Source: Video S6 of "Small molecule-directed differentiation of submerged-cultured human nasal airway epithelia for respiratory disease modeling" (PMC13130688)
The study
The authors grow human nasal epithelial cells from nasal brushings under medium on ordinary plastic, with a Notch-pathway inhibitor (DAPT) and a BMP inhibitor (DMH1), and use the cultures to study airway diseases.

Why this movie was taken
It belongs to a set comparing cilia in cultures from healthy donors and from people with primary ciliary dyskinesia (PCD), an inherited disorder of airway cilia. This donor carries CCDC40 mutations; the culture was differentiated submerged. A single greyscale bright-field panel, with no fluorescence colour, taken with a 40× objective in a 37 °C chamber after PBS washes. The methods state at least 200 frames per second. The printed clock runs from 0 to 2.518 s; the file has 512 frames. Scale bar 50 µm.

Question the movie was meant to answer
Is there any ciliary movement in this culture, and if so where in the field, how fast and of what kind?

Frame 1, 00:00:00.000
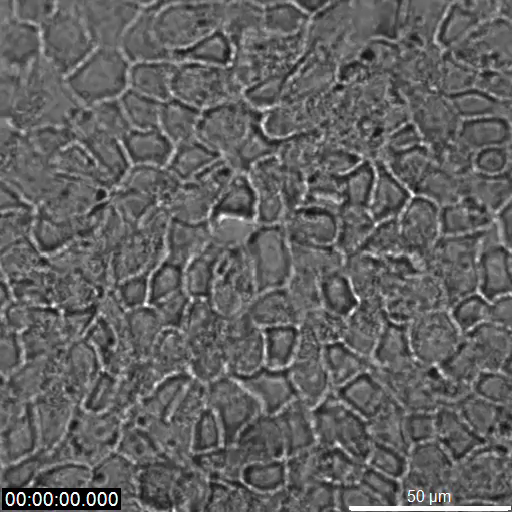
Nasal epithelial cells have formed a closed sheet, viewed here through its apical face. Tightly fitted polygonal cells, mostly about 10-20 µm across, meet at refractile borders, so the epithelium looks confluent and intact. Such sheets normally mix secretory and multiciliated cells. DAPT blocks Notch signalling, which otherwise holds cells back from the multiciliated fate. Each multiciliated cell carries many motile cilia, whose dynein arms slide microtubule doublets against one another; healthy human airway cilia beat at roughly 10-15 Hz near 37 °C, pushing mucus along.

CCDC40 works with CCDC39 as a ruler along each doublet, setting the 96-nm repeat at which inner dynein arms, radial spokes and the nexin-dynein regulatory complex attach. In other patients, its loss disorganises the axoneme and leaves cilia immotile or making stiff, fast, shallow strokes. The 2.5 s recording would span some 25-35 normal beats, enough to detect either a stroke or a faint flicker.

Several cells have finely stippled surfaces, while neighbours look smooth. The stippling may be cilia seen end-on, but microvilli, granules or adherent mucus could look the same without a label. A single frame cannot show beating, so these grainy patches are the places to watch.

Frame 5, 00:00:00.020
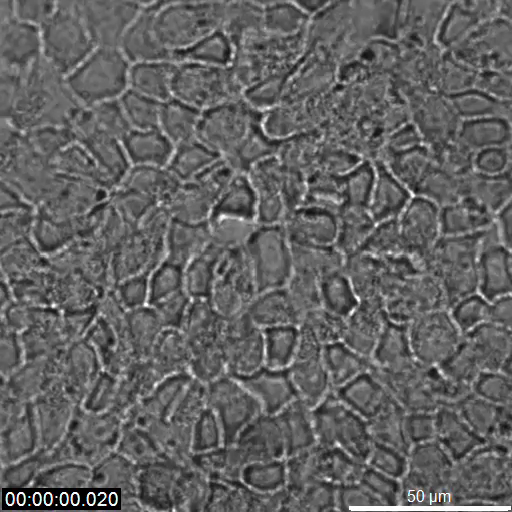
A minority of the stippled surfaces are already moving within these first 20 ms, while the cell borders stay put. The grain rearranges on the narrow stippled cell against the right side of the box-shaped cell, at the near edge of the coarser patch toward the upper right, and most strongly on stippled cells farther left. It changes about three to five times as much there as on the smooth cells. Most of the other stippling, including most of the coarse patch, holds its arrangement.

At 10-15 Hz, 20 ms is about a fifth to a third of a beat. Normal airway cilia, about 6-7 µm long, could sweep their tips several micrometres in that time and blur the whole surface of a multiciliated cell. Here only fine grain shifts, within a cell or part of one, so any bending is small.

If the grain is ciliary, this could be weak dynein-driven bending on axonemes whose inner arms and regulatory complexes are misplaced by CCDC40 loss. Thermal jostling of slack cilia or granules would look similar over so short a time; a repeating rhythm would tell them apart.

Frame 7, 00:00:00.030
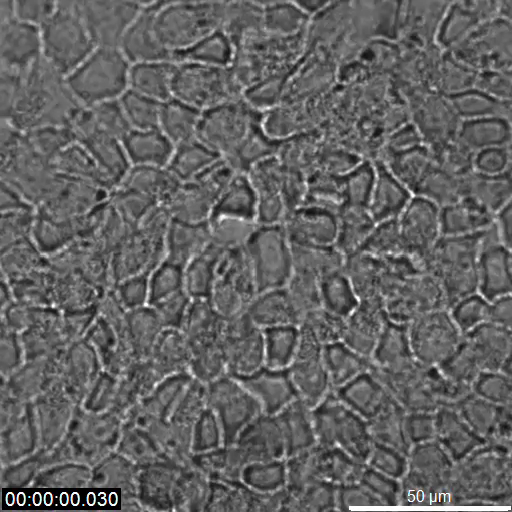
The moving patches shift again over another 10 ms, and unequally. The far-left stippled cell and the near edge of the coarser patch toward the upper right change clearly. The narrow stippled cell beside the box-shaped cell changes little, only slightly more than the smooth cells. Borders and smooth cells stay fixed.

Ten milliseconds is a tenth to a seventh of a 10-15 Hz cycle, so a cilium near the end of its swing would barely move while one in mid-stroke would move a lot. The unequal changes may therefore reflect tufts at different phases, although random jostling would also be uneven over such a short step.

Cilia on separate cells are usually out of phase unless fluid coupling draws them together. In a densely ciliated healthy sheet most stippled surfaces would be somewhere in a stroke at any moment. Here most remain still, so the activity is sparse as well as small, as expected if the axonemal defect disables many cilia, or if few cells are ciliated.

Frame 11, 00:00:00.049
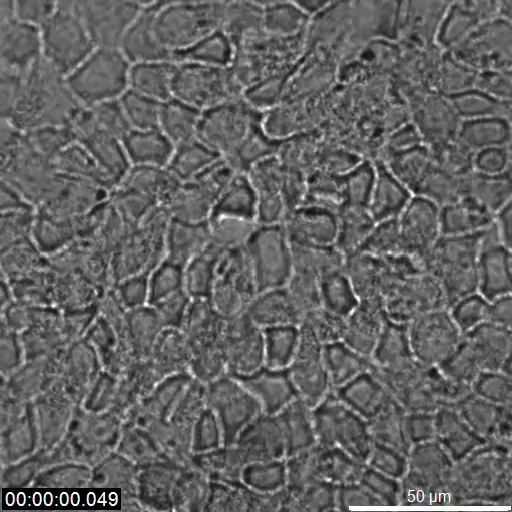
The same small patches keep rearranging over this further 19 ms. The narrow stippled cell beside the box-shaped cell, nearly quiet in the previous step, now changes strongly. So does a granular stippled cell to the left of the bright-edged central cell. Both change about three to four times as much as the smooth cells, and their borders do not move.

A surface that slows and then moves again is what a cilium reversing at the end of a swing would produce. At 49 ms, a cilium beating near 10 Hz has completed about half a cycle, so the grain would be near the opposite side of its stroke. The timing fits a beat but does not yet show one.

If these are cilia, some dynein force is still bending axonemes that lack a normal 96-nm ruler. Outer arms are spared in patients with CCDC39/40 defects (PMC11274998), so part of the motor is probably present. The motion stays within a patch and does not sweep across a whole cell.

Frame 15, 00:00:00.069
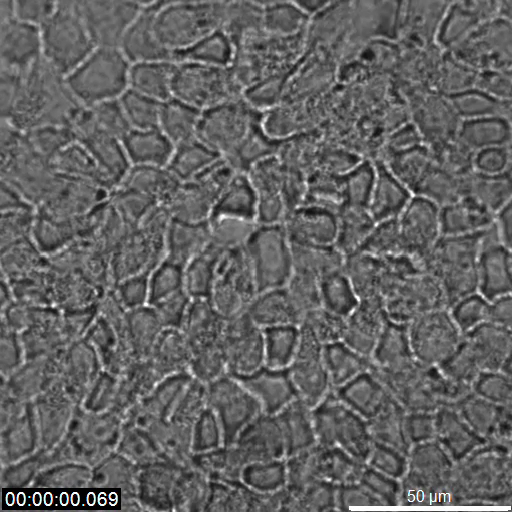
The active patches continue to move through another 20 ms. The granular cell left of the bright-edged central cell, a patch beyond the coarser area toward the upper right, and a stippled patch just right of the small dark-rimmed cell near the box-shaped cell change most. The smooth cells change less than half as much. Fine grain is displaced within these patches, with no sweep across a cell and no pull on the borders.

Sixty-nine milliseconds is about two-thirds of a cycle at 10 Hz and nearly all of one at 13-15 Hz. The movement has persisted for most of a plausible beat in several separate places, so a single twitch is now unlikely.

The small dark granules do not drift, so nothing here shows transport over the sheet, although they may be attached or inside cells. Cilia with misplaced inner arms and nexin links could bend too little to push fluid. Telling an active beat from thermal motion still needs several cycles.

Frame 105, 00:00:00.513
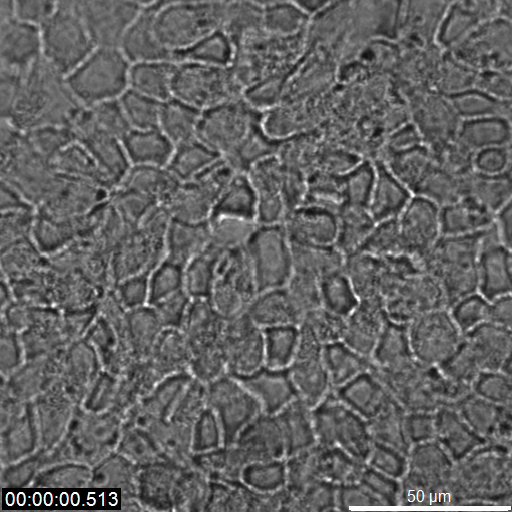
Several patches of cells are beating rhythmically, which becomes clear over these 444 ms. The granular cell left of the bright-edged central cell and the narrow cell against the box-shaped cell move back and forth at about 9-10 Hz, roughly four cycles. A patch just right of the small dark-rimmed cell repeats faster, near 12 Hz. The grain shuttles about 1-3 µm and then returns.

Thermal jostling in fluid has no preferred frequency, so a repeating rhythm points to active, dynein-driven bending. These are therefore very probably cilia, although no stain confirms it. Their rate is near that of normal airway cilia, but their excursion is small and each patch covers only part or all of one cell.

In the coarser patch toward the upper right, only the grain along the near edge moves; the small ring beside a dark granule and most of the surrounding grain stay in place. Neighbouring cells thus range from beating to still. Small strokes fit CCDC40 loss, which leaves dynein able to slide doublets but weakens the links that shape sliding into a full bend.

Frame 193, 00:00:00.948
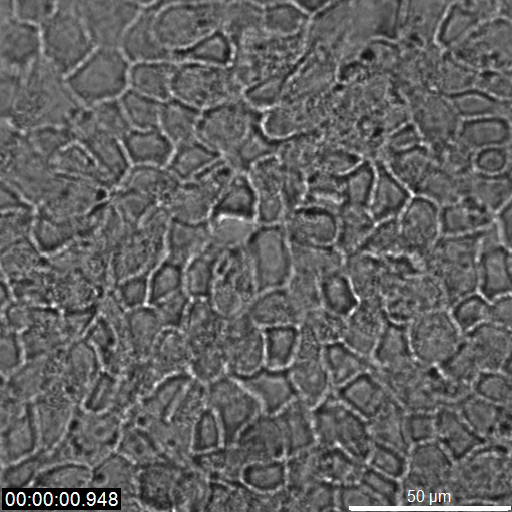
The patches keep beating through another 435 ms without fading. Left of the box-shaped cell, parts of a stippled cell oscillate at about 8-9 Hz, and the stippled cell farther left, next to the dark granule where several cells meet, moves continuously. The cell pressed against the box-shaped cell's left side stays still. No border is tugged, so the strokes are too weak or too local to shake neighbouring cells.

The far-left cell is less regular than the others. Its movement spreads over about 4-15 Hz without one clean rhythm, as would be expected if many poorly coordinated cilia overlap there. Thermal motion may contribute more in that cell.

The dark granule beside it holds position to within a few hundredths of a micrometre. A loose micrometre-sized particle in saline should wander by around a micrometre in a second, so this granule is anchored, inside a cell or held in mucus. It cannot report flow, and whether these small strokes move any fluid remains unknown.

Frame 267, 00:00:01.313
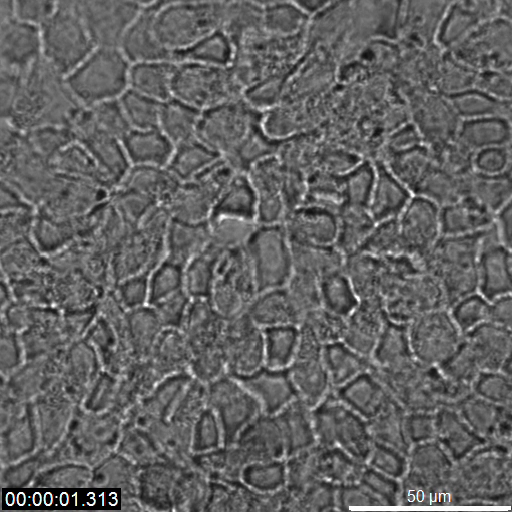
The cells around the box-shaped cell differ sharply over this 365 ms. The narrow stippled cell against its right side beats near 10 Hz, about three to four cycles, and a patch beyond it near 12 Hz. Meanwhile the cell with paired dark rods and the cells just below keep their arrangement. Two active patches only 15-20 µm apart keep their own rates, so they are not locked together.

Healthy cilia on one surface couple through the fluid into travelling waves. Different rates side by side show that these patches act on their own, probably because strokes this small and sparse couple weakly.

The beating also argues against general energy failure, since dynein needs ATP and neighbours share the same medium and temperature. The still cells may carry immotile cilia or none. In other patients, CCDC39/40 loss leaves cilia in place while disorganising the axoneme (PMC11274998), so immotile cilia are plausible; only an axonemal stain of this field could tell.

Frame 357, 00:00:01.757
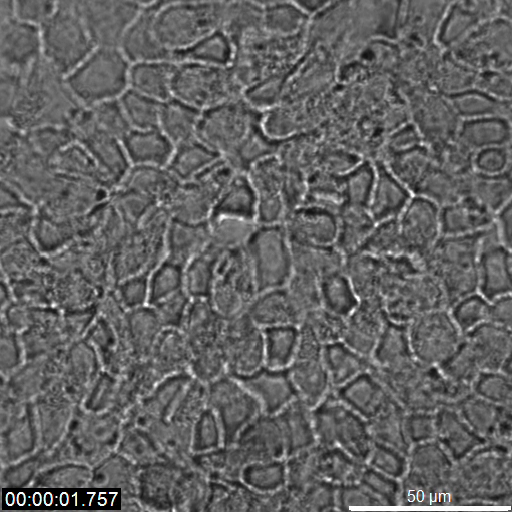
The beating carries on through another 444 ms at the same strength. The granular cell left of the bright-edged central cell and the cell against the box-shaped cell both stay near 9 Hz, about four more cycles. The patch beyond the latter stays near 12 Hz. The cell with paired dark rods remains still. The active cells show no bursts or pauses on this scale, and no new cell joins in.

Steady activity means that dynein in these patches is supplied with ATP and cycles continuously. In other CCDC40 patients the outer dynein arms remain, because they dock independently of the 96-nm ruler, whereas inner arms and nexin links are lost (PMC11274998). If that holds here, outer-arm force would drive a beat whose rate is nearly normal but whose bend is shallow, which fits the small excursions.

The textbook flicker in such patients is described as rapid. These patches are not fast, so small amplitude fits that description better than speed does.

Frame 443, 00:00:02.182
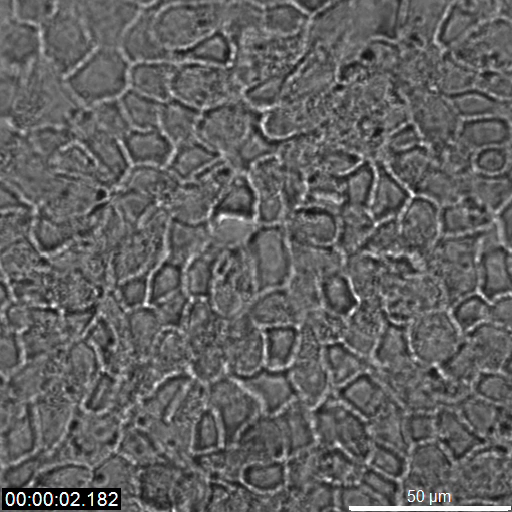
Below and to the left of the box-shaped cell, a tuft beside an arch-shaped cell beats over these 425 ms at about 13-14 Hz, some five or six strokes, each displacing grain by roughly 2 µm. The narrow elongated cells farther left, and the dark granule there, stay in place. The active patches elsewhere keep going too, including the granular cell left of the bright-edged central cell, near 10 Hz.

This is among the fastest rhythms in the sheet, while patches toward the upper right run nearer 7-8 Hz. One temperature and one bath serve all of them, so the spread probably comes from differences between cells, for example in ciliary length, crowding or how disordered the axonemes are.

Activity has now been present in each part of the recording over 2.18 s, so it is sustained rather than rare twitching. Cooling would slow all the patches, and rates of 7-14 Hz make it a poor explanation for the small strokes. A structural defect in bending from CCDC40 loss is a better fit.

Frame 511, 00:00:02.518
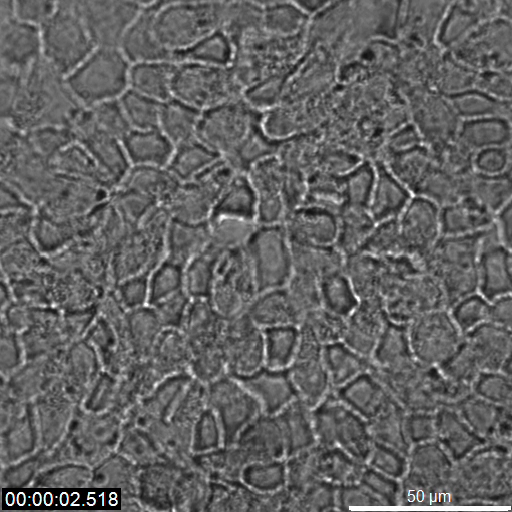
The sheet ends the recording with its scattered patches still beating, for another three to four cycles in these last 336 ms. The granular cell left of the bright-edged central cell runs near 9 Hz, the cell against the box-shaped cell near 10 Hz and the lower-left tuft near 13 Hz. The granular oval cell right of the bright-edged cell, and the coarse grain beyond it, remain still, as do most stippled surfaces.

The culture therefore has residual movement, very probably ciliary, in about 15-20 small patches over some 3-4% of the field. It is rhythmic at roughly 7-13 Hz, shallow at about 1-3 µm, and without a shared wave.

In *Chlamydomonas*, loss of the ruler leaves flagella short and paralysed although their dyneins still work (PMC4562644). These human cells keep more motion than that, perhaps through outer arms or partly working protein; the movie cannot say which. In an airway, such sparse, shallow strokes would probably move little mucus. Whether the still cells carry immotile cilia or none remains open without a stain.

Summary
Nasal epithelial cells form a closed sheet whose borders stay fixed from 0 to 2.518 s, while small patches on a minority of cells beat throughout. In healthy multiciliated cells, dynein slides microtubule doublets past one another, and the 96-nm CCDC39/40 ruler places the inner arms and regulatory complexes that turn sliding into a bend. In other patients with ruler defects the outer arms remain and the beat is stiff, shallow and flickering (PMC11274998); a CCDC40 patient's spheroids were immotile or stiffly flickering (PMC5364668).

Here about 15-20 patches, together 3-4% of the field, move rhythmically, mostly at 7-13 Hz. Grain shuttles roughly 1-3 µm and returns, with steady strength from start to end. Thermal motion has no preferred frequency, so most of this is active and very probably ciliary, although no stain confirms cilia. Most stippled surfaces show no movement.

The healthy submerged culture of the set (identified by file order) moves over about 44% of its field, with larger changes. Two other cultures in the set show essentially none, so camera, lamp or stage effects do not create the rhythm.

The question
Yes, there is movement, and it is residual. Where: the granular cell left of the bright-edged central cell; the narrow cell against the right side of the box-shaped cell and a patch beyond it; parts of a stippled cell to its left; a tuft below and to the left; a cell far to the left; and patches toward the upper left, the top and the upper right, including one edge of the coarse patch. How fast: near 9-10 Hz in the first two, about 11-13 Hz in the patch beyond the box-shaped cell, 13-14 Hz in the lower-left tuft and about 7-10 Hz toward the upper left and upper right. The far-left cell is irregular, spread over about 4-15 Hz. These are rates of image change, which can exceed the beat rate if contrast repeats twice per stroke. What kind: shallow, local back-and-forth motion without a shared wave. A view from above cannot separate effective from recovery strokes, and transport was not tested, because the dark granules are anchored.

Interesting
1. The beat rate is near normal while the stroke is small and few cells take part. Remaining outer-arm dynein may set the pace while lost inner arms and nexin links limit the bend. This is a guess that fits other patients; side-view filming of single cells, with DNAH5 and DNALI1 or GAS8 staining, would test it.

2. Neighbouring cells differ: two patches about 20 µm apart run near 10 and 12 Hz, and cells beside them are still. I am confident of the difference but not its cause, which could be ciliary number, length, axonemal disorder or absence of cilia. Acetylated-tubulin staining of the same field would separate immotile from unciliated cells.

3. The far-left stippled cell moves strongly but without one clean rhythm. Overlapping, uncoordinated cilia or some thermal jostling could produce this. Blocking dynein or depleting ATP should abolish an active beat and largely spare thermal motion.

